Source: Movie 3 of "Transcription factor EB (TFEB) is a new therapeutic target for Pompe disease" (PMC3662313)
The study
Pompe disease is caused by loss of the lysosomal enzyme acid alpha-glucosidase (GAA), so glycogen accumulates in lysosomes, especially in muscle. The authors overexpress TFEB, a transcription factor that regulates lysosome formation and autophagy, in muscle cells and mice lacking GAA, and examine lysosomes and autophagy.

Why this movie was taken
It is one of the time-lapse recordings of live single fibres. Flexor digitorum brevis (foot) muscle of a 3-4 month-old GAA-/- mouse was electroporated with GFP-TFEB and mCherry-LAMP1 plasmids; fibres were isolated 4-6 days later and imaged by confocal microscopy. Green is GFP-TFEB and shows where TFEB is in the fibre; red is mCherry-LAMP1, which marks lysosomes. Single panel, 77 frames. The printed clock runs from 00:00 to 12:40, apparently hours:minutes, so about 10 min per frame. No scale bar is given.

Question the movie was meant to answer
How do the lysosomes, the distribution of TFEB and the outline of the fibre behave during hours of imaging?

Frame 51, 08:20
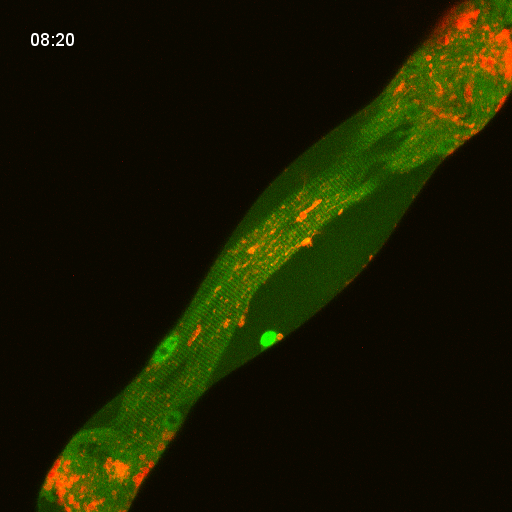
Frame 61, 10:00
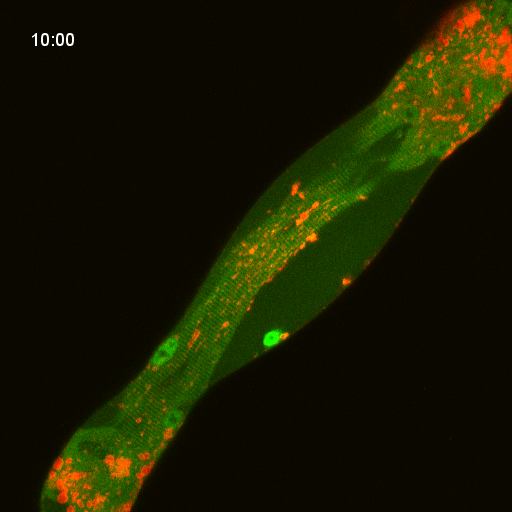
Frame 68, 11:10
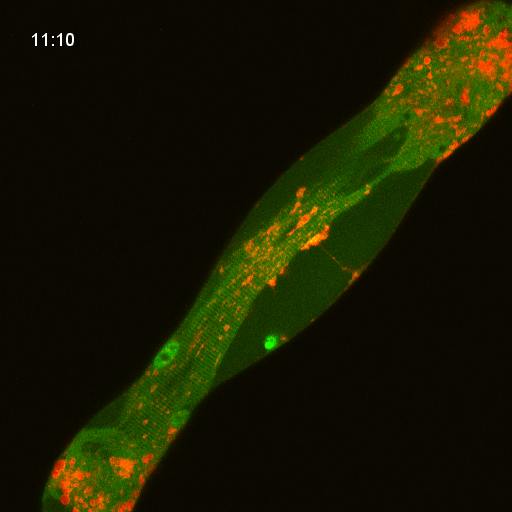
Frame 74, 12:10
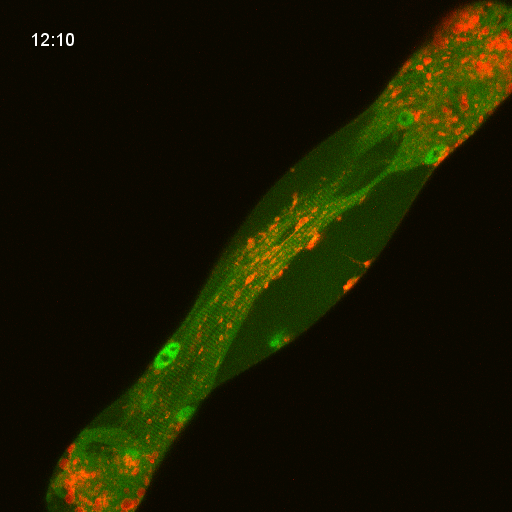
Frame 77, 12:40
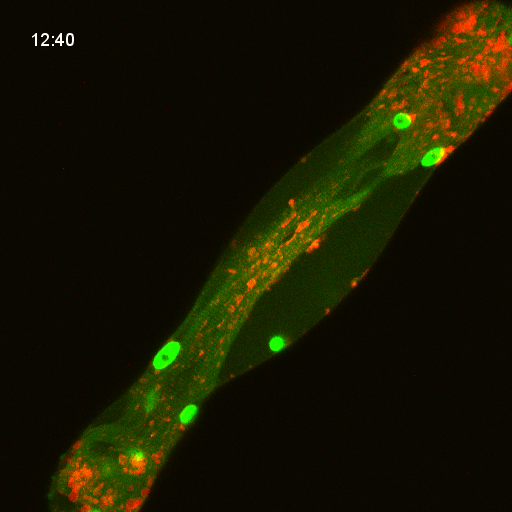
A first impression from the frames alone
Distant nuclei of one fibre refill with TFEB almost together, steeply in the last 20-30 minutes. Seen: from about 11:20 several widely separated nuclei gain TFEB, by 12:40 at least seven are bright, and the core cytoplasm and smooth spaces dim while LAMP1 does not. Nuclei already outlined by dark holes at 11:10 gain signal around those holes, so refocusing alone is unlikely. Known: mTORC1 retains TFEB in the cytoplasm and favours its export, and calcineurin promotes its entry. Inference: a fibre-wide switch, after hours of slow change, points to a threshold or a spreading signal (nutrient depletion, calcium leak, energy failure, light stress or lysosomal damage). The file ends during the steep phase, so the plateau is unknown.

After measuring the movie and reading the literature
Stressed muscle fibre fills its nuclei with TFEB
After more than eleven hours of imaging, six of seven measured nuclei in one muscle fibre began to take up TFEB within about 30 minutes of each other and filled over the next hour, fastest at the end; the authors already report that imaging stress causes this entry.

What could not be tested comes first: the movies contain no calcium, ATP or calcineurin measurement, no low-light control and no GFP-only fibre, so the cause of the switch stays open.

A muscle fibre has many nuclei in one cytoplasm, and TFEB collects in nuclei once it is dephosphorylated. In Movie 3, six of seven tracked nuclei began a sustained rise at frames 69-72, across about 190 um, and reached 1.5 times baseline within about 20 minutes of one another. Growth was slow for about 50 minutes, then faster in six of six. Ratios of 1.0-1.8 became 2.1-4.2, some saturated. Cytoplasm lost 20% of its green and the bleb spaces dimmed. Red sharpness held, and nucleoli outlined beforehand stayed in place while nucleoplasm filled around them. This is nuclear entry. Cautions: the seventh nucleus was bright all along, two of the six may partly come into focus, and one slowed at the last step. 'Refill' is loose, since only three of seven had clearly lost TFEB before.

The source paper reports the event: hours of time-lapse stress cause 'massive translocation of TFEB into the nuclei', citing this movie, Fig 4B and Fig S8A. It gives no time course in what I read.

Entry occurs in both other GFP-TFEB movies opened. In movie 1 slow entry is followed by a halving of cytoplasmic TFEB in 40 minutes. That collapse begins in the frame of the largest movement, with sarcomeres 10-13% shorter in three of five windows; both later partly recover. In Movie 3, two of three readable windows shorten faster during the steep stage. But they had been shortening for hours before entry, and movie 8 jumps in its last frame without shortening. Movie 1 also changes focus, and two of its nuclei rise only one frame after the contraction. In movie 8 the slow stage is graded from one end, so near-simultaneous onset is not general. GFP-LC3 fibres in movies 2 and 5 show no nuclear filling by eye, a weak control.

The best reading is stress-driven TFEB activation, as the authors say, perhaps speeded by failing calcium or energy control. Calcineurin brings TFEB into myonuclei in exercise, which makes calcium plausible, no more; nutrient loss with mTORC1 inhibition is about as likely. Ten-minute sampling cannot separate a threshold from a fast spreading signal. TFEB shuttling on this time scale is ordinary in cultured cells.

The finding is therefore confirmed but already in the source paper. Only the timing, the slow-then-steep course and one partial reversal are unreported as far as I searched.

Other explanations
1. Refocus or drift: may add to 'in', 'end', bleb nucleus and to movie 1 after its shift; does not explain U1, U2, core and low with steady red sharpness and falling cytoplasm. 5% as whole cause.
2. Passive entry of any GFP protein into a dying fibre: against, signal concentrates 2-9-fold rather than equalising, and the movie 1 fibre is imaged for 11 more hours. The GFP-only dying fibre that would test it is absent; GFP-LC3 movies 2 and 5 are another protein in fibres that keep their shape. 7%.
3. Nutrient depletion and mTORC1 loss without Ca2+ or energy crisis: fits slow entry in 3 of 3 movies, and shuttling at this speed is known in HeLa; weaker for movie 1's abrupt step. 35%.
4. Signal spreading from one end: in movie 3 nuclei near both ends start at frames 69-70. In movie 8 the slow stage is graded along the fibre (frame 13, bottom to top: 4.4, 3.4, 2.8, 3.1, 2.3, 2.2, 2.0, 1.7). So near-simultaneous onset is not general. At 10 min per frame, a fast wave cannot be told from a common trigger.
5. Gain or display change: background flat, red not scaled. <2%.

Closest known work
Nearest: PMC3662313 (opened), the source: same movie and same event, stress-driven TFEB entry. Left as new: onset times per nucleus, the slow-then-steep course, and partial return in movie 1.
PMC5241227 (opened): exercise drives TFEB into mouse myonuclei with cytosolic depletion, attributed to calcineurin; no live kinetics within one fibre in the passages read.
PMC6098152 (opened): TFEB-GFP in HeLa shuttles continuously and leaves nuclei within 20 min of refeeding; same time scale, single-nucleus cells.
PMC4896000 (opened): starvation or Torin1 gives a transient nuclear peak near 1 h, starvation a second rise at 15 h; HeLa/MCF7 populations.
PMC12697359 (abstract only): cAMP moves TFEB-GFP in within 30 min, back by 8 h.
PMC4931332 (abstract only): ROS, TRPML1 Ca2+ release, calcineurin, TFEB.
No paper on within-fibre synchrony or coupling to shortening was found in title/abstract searches, which is a limited search.

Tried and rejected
Refocus as sole cause. Gain or bleaching. 'Most nuclei first emptied': only 3 of 7 fell, so dropped. Conservation of green: in-plane cytoplasmic loss (735 k units) far exceeds visible nuclear gain (192 k); saturation and out-of-plane nuclei may explain this, but transfer is not shown quantitatively. Onset wave in movie 3: none resolved at 10 min. Movie 1 tracker values across frame 22 for nuclei (420,112), (430,75) and probably (64,472) and (23,507) discarded: the fibre shifts more than the search range and images show nuclei bright earlier. Spacing values of about 8 px or more are band-edge readings, not sarcomeres. Green striation sharpness at frame 77 not used. The -6.7% green step at frame 21 of movie 3 is fibre-wide and unexplained. The mean red of movie 3 falls slightly, and upper-end red locally falls 91.7->57.7 (frames 68-77), so LAMP1 is not strictly constant everywhere.

